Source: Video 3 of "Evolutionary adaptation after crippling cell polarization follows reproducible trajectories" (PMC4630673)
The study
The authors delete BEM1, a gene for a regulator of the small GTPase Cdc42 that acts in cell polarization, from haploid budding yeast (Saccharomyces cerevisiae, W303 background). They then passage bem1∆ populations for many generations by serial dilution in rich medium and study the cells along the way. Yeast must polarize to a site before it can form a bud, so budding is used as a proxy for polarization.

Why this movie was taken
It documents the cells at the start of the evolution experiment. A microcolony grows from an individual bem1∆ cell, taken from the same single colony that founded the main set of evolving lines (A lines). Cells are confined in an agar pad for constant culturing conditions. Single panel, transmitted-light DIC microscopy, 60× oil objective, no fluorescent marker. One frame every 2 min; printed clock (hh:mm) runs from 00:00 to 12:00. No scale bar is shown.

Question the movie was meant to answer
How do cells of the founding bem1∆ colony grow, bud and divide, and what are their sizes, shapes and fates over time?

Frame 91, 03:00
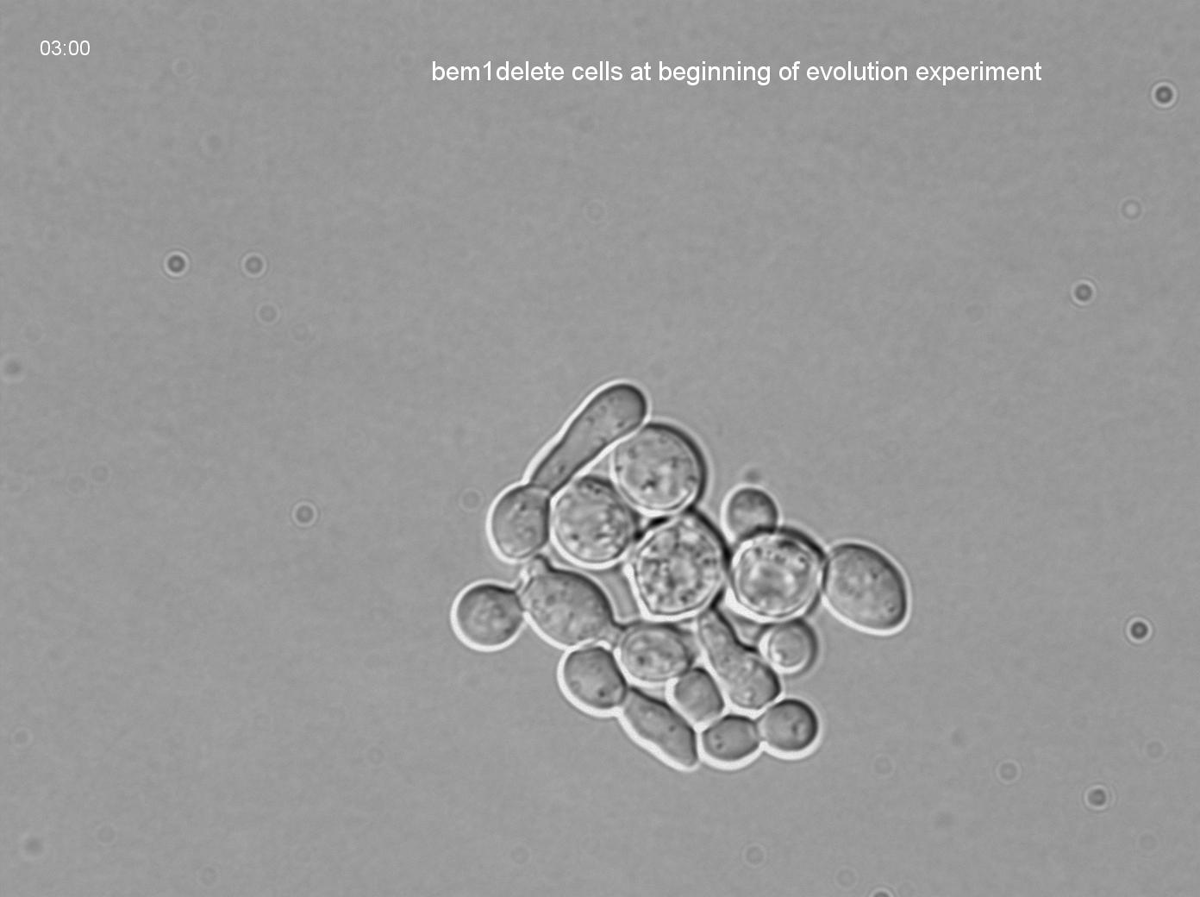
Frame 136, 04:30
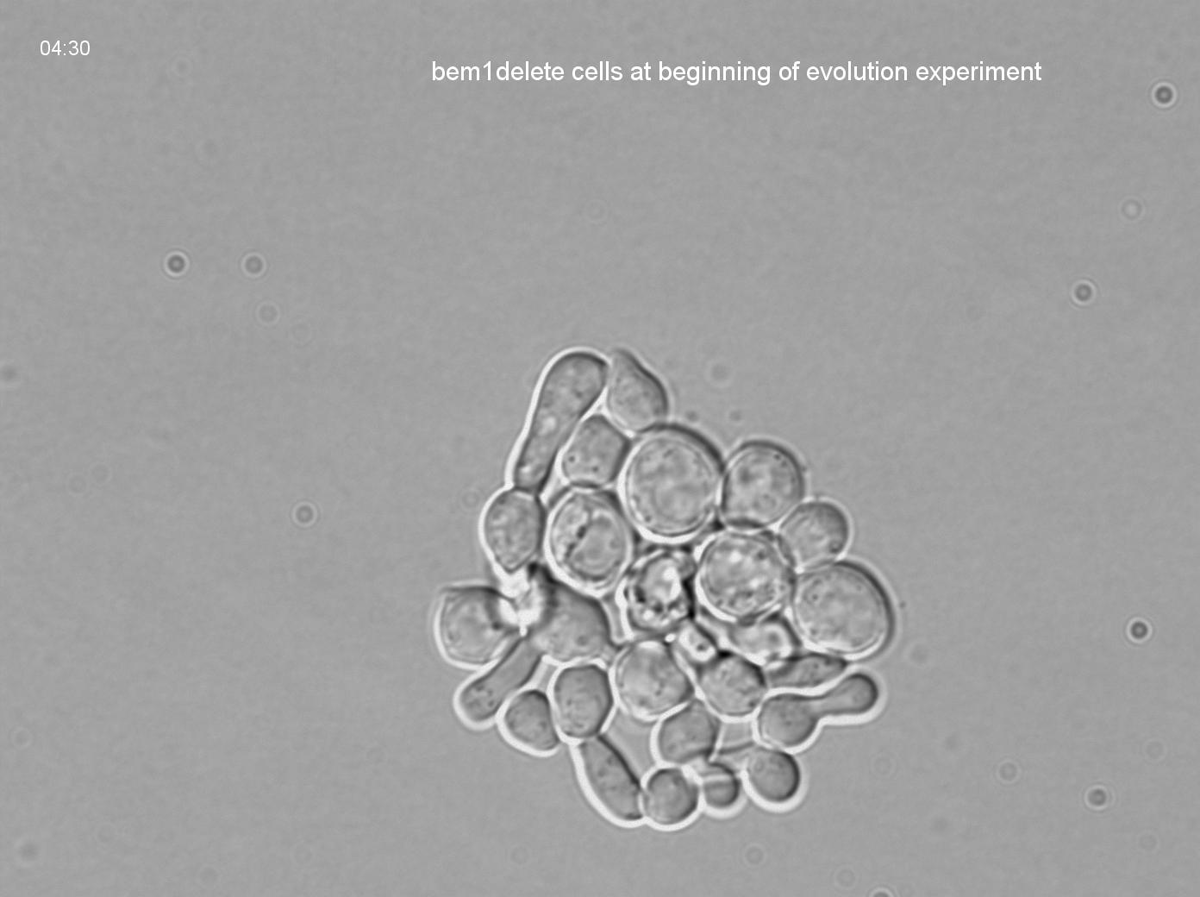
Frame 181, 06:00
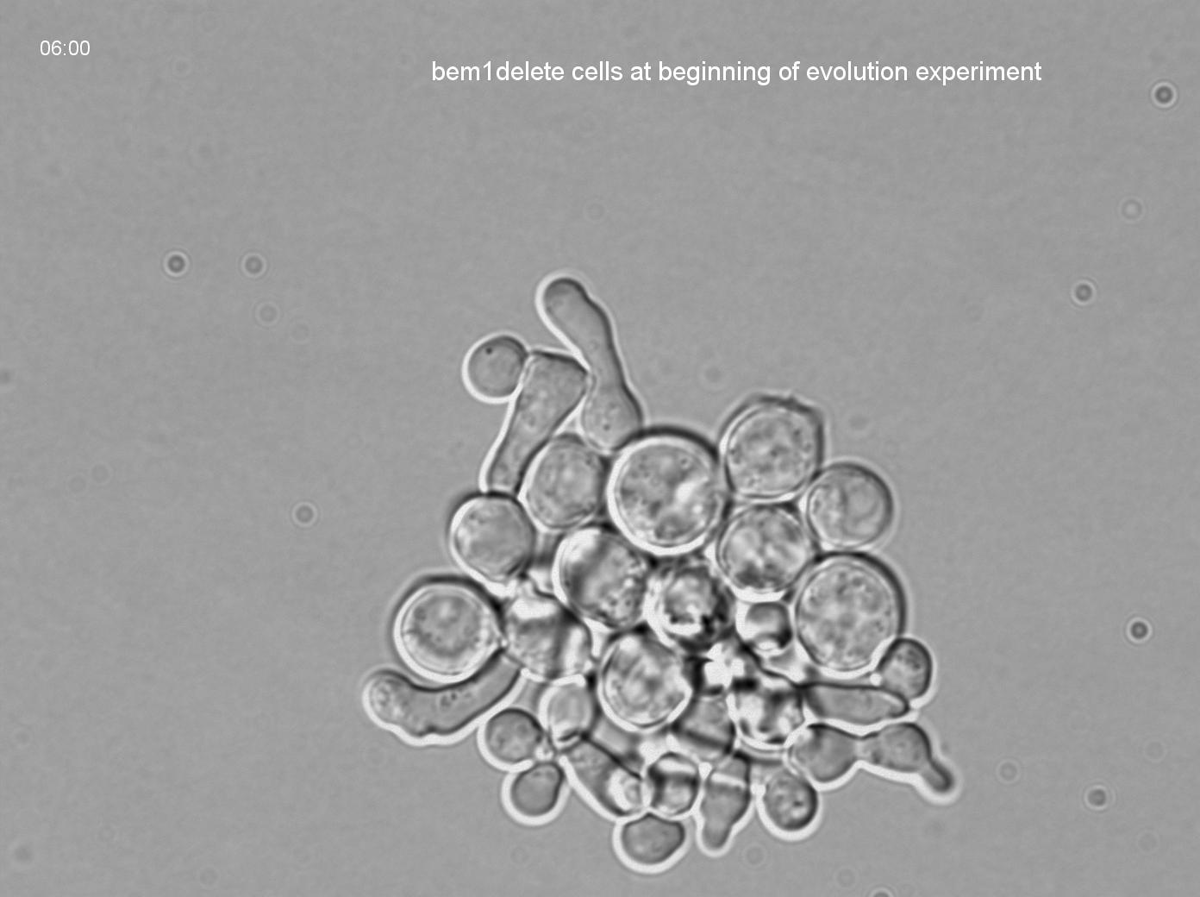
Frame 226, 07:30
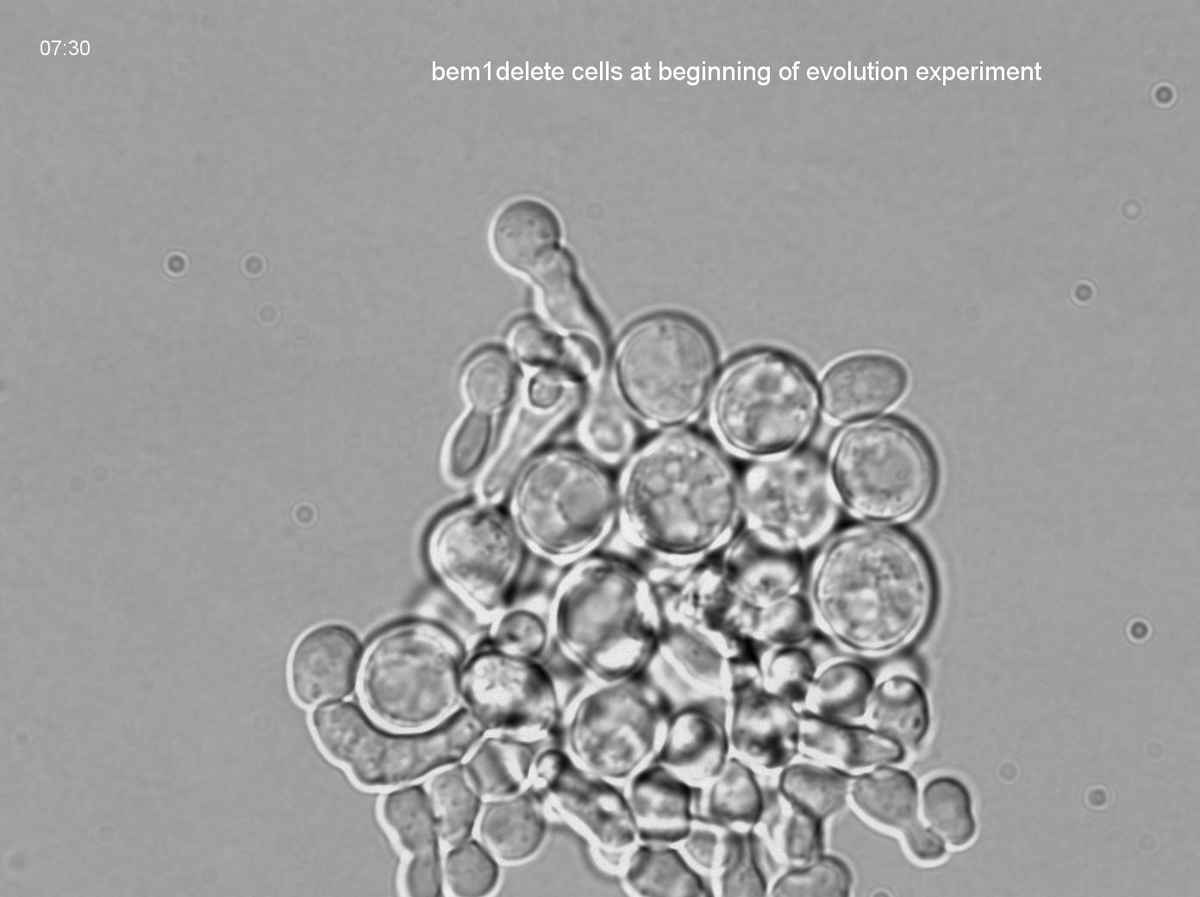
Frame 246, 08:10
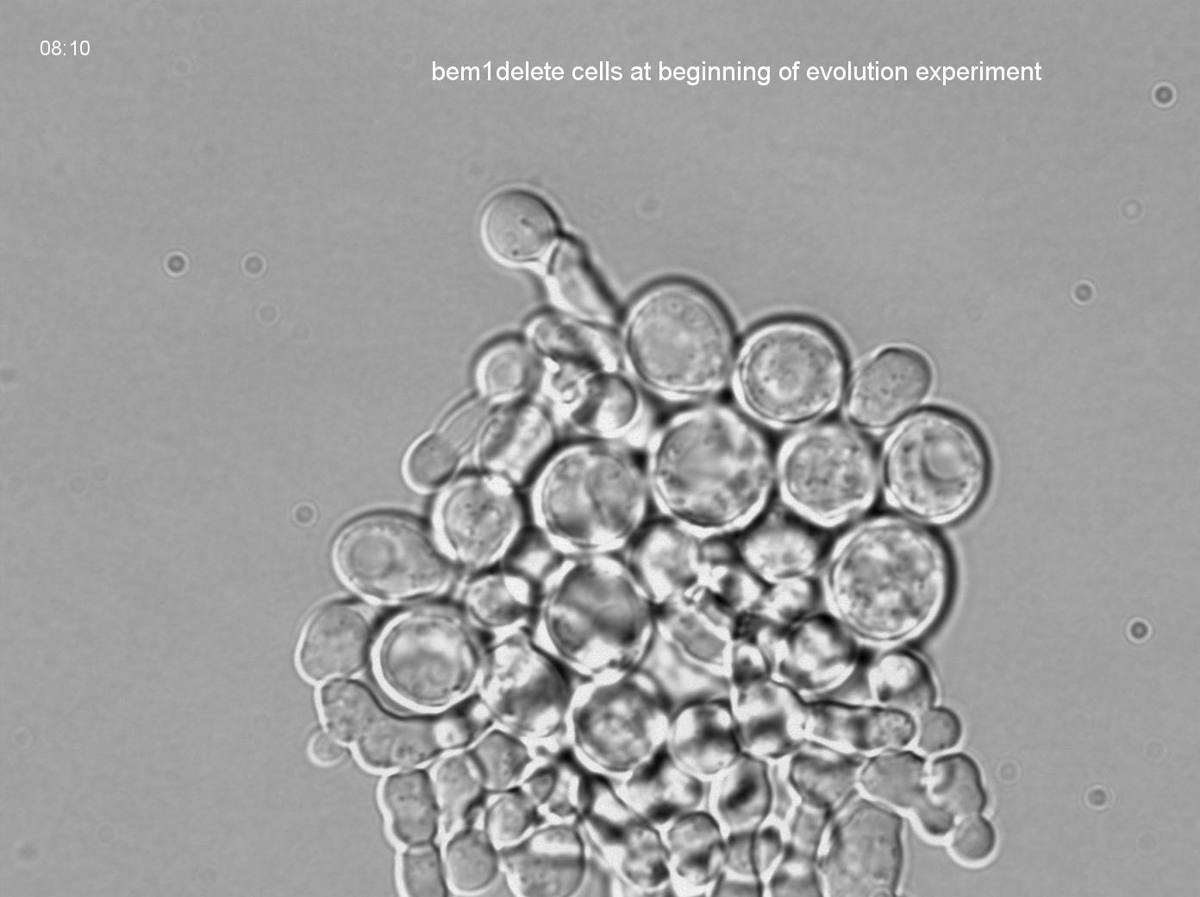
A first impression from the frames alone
Some delayed cells become angular on their free side, then round up, possibly traces of competing or abandoned growth sites. Seen: the left-margin cell becomes box-like, with corners facing open medium, then is round by about 05:08. Independently, the upper-right cell becomes polygonal at its free edge and later rounds. Neighbour contact cannot directly mould corners in open medium. Established knowledge: surface growth is directed by local Cdc42, and Bem1 normally helps one site win. Inference: several weak or wandering sites may each add wall briefly before dissolving. The second cell later fails with clumped contents at 10:46, so uneven wall may have lasting cost. Uneven wall stiffness or an out-of-focus bud could also give corners.

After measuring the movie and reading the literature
Abandoned bud sites may leave corners on cells
Two yeast cells lacking the polarity gene BEM1 grew corners on their free side that later smoothed away, and in a companion movie of a polarity marker one cell gained two such corners exactly where two growth sites had formed and been given up.

First, what cannot be settled: Video 3 carries no polarity marker, so the cause of the corners in its two cells is untested, and no z-stack excludes a hidden bud.

Yeast without BEM1 struggle to settle on one place to bud. In this movie 2 of 2 named delayed cells turn angular on their free side and later become round again. The shapes are real. In the left-margin cell peak curvature rises from that of a circle (1.00) at frames 91-99 to 3.64 at 113-126; the corner starts earlier and lingers later than the reader reported. In the upper-right cell one corner appears at frames 159-161 and a second from about 167; both fade. The free arc of the cell next door has a median of 1.12-1.13 in the same frames. At frames 197-198 the upper-right cell buds clockwise of its second corner, not at a corner, as the last angularity disappears.

The paper's Video 5, which follows the polarity marker Spa2, gives a case where the cause can be examined. In one bem1∆ cell a Spa2 spot sits at the upper right at frames 198-207 and leaves. The wall there stays raised (relative radius 1.139, against 1.012 before) and later relaxes to 1.037. A second spot at frames 211-213 leaves a weaker corner (0.991, 1.098, then 1.026), partly while some Spa2 remains. The cell is box-like in between and buds at neither place. One bem1∆ bem3∆ cell looks similar by eye, and an unmarked bem1∆ spore-colony cell also has a corner.

Results against this reading: a second pointed Video 5 cell had no clear spot, and one brief spot left no obvious corner. So marker-first holds in 1 of 2 angular cells there. Absence from sampled wild-type frames is weak evidence.

The best explanation is a site that forms, adds wall locally and is abandoned, at about 65% for the Video 3 cells. Local wall deposition is inferred. 'Abandoned in turn' fits better than 'competing'. A lasting cost rests on one cell that died about four hours later and is not supported.

The paper already reports abortive and multiple polarity sites and plots their durations; a supplementary still appears to show the box-like cell without comment. It is the only paper I opened, and the passages read do not link site to shape. Four abstract-level searches found no such link, a limited test. What is left as new is modest: a temporary shape trace after an abandoned site, measured at two sites in one cell.

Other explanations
1. Uneven wall stiffness or swelling against stiff patches, without a polarity site: about 17%. For: many cells swell, and one pointed Video 5 cell has no obvious spot. Against: rapid onset at one angle in Video 3, and 2 of 2 measured spot-then-corner sequences in one Video 5 cell.
2. Neighbour contact or adhesion pulling the wall: about 8%. For: flat faces beside the corners run towards neighbours, and the final rounding of the upper-right cell coincides with its lower contact loosening. Against: corners face open medium.
3. Overlapping out-of-focus bud: about 6%. For: single plane, multilayered colony; no z-stack, so not excluded. Against: the corner is continuous with the sharp wall, and no bud later emerges at either corner of the upper-right cell.
4. DIC shading, focus or tracking artefact: about 4%. For: DIC edges exaggerate curvature, and the control arc reaches 2.00 in single frames. Against: corners persist for tens of frames at fixed angles while the neighbour's median stays 1.12-1.13, and similar shapes occur in fluorescence.
5. Mating-type projection: very unlikely; no pheromone or partner is described.

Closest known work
PMC4630673, the source paper, is the nearest known result and the only paper I opened. Same: abortive and multiple Spa2 sites in bem1∆ cells. Left as new: that an abandoned site can be followed by a corner that outlasts the marker (one measured cell, two sites), and that similar corners occur in the founding colony.
Seen as search listings only, not opened: PMC4728132 (competition between Cdc42 clusters resolving to one), PMC5536948 (optogenetic recruitment of Cdc24 or Bem1), PMC7876276 (response to polarization failure). No corners are mentioned in the parts shown.
Four searches match titles and abstracts only; a description in a full text or figure could have been missed.

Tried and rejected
The first tracer lost both cells and was replaced by a path-based tracer with hand-placed centres. Curvature near neighbours was not used: the control cell's high values at 95-115 degrees come from an attached neighbour, so only its free arc was compared. Video 5 radii during a bright spot were not used because glare enlarges the outline. I looked for a Spa2 spot before the pointed lower-right Video 5 cell and found no clear one. The Video 5 spot near 105 degrees (frames 234-238) and a faint one near 95 degrees (219) could not be tested because they lie in the reference sector. Not done: a census of all spots and corners, repeat of the Video 5 measurement with independently fitted centres, measurement of the Video 6 and Video 2 cells, and survival of angular against smooth cells. Lasting cost was rejected as untestable from one cell.

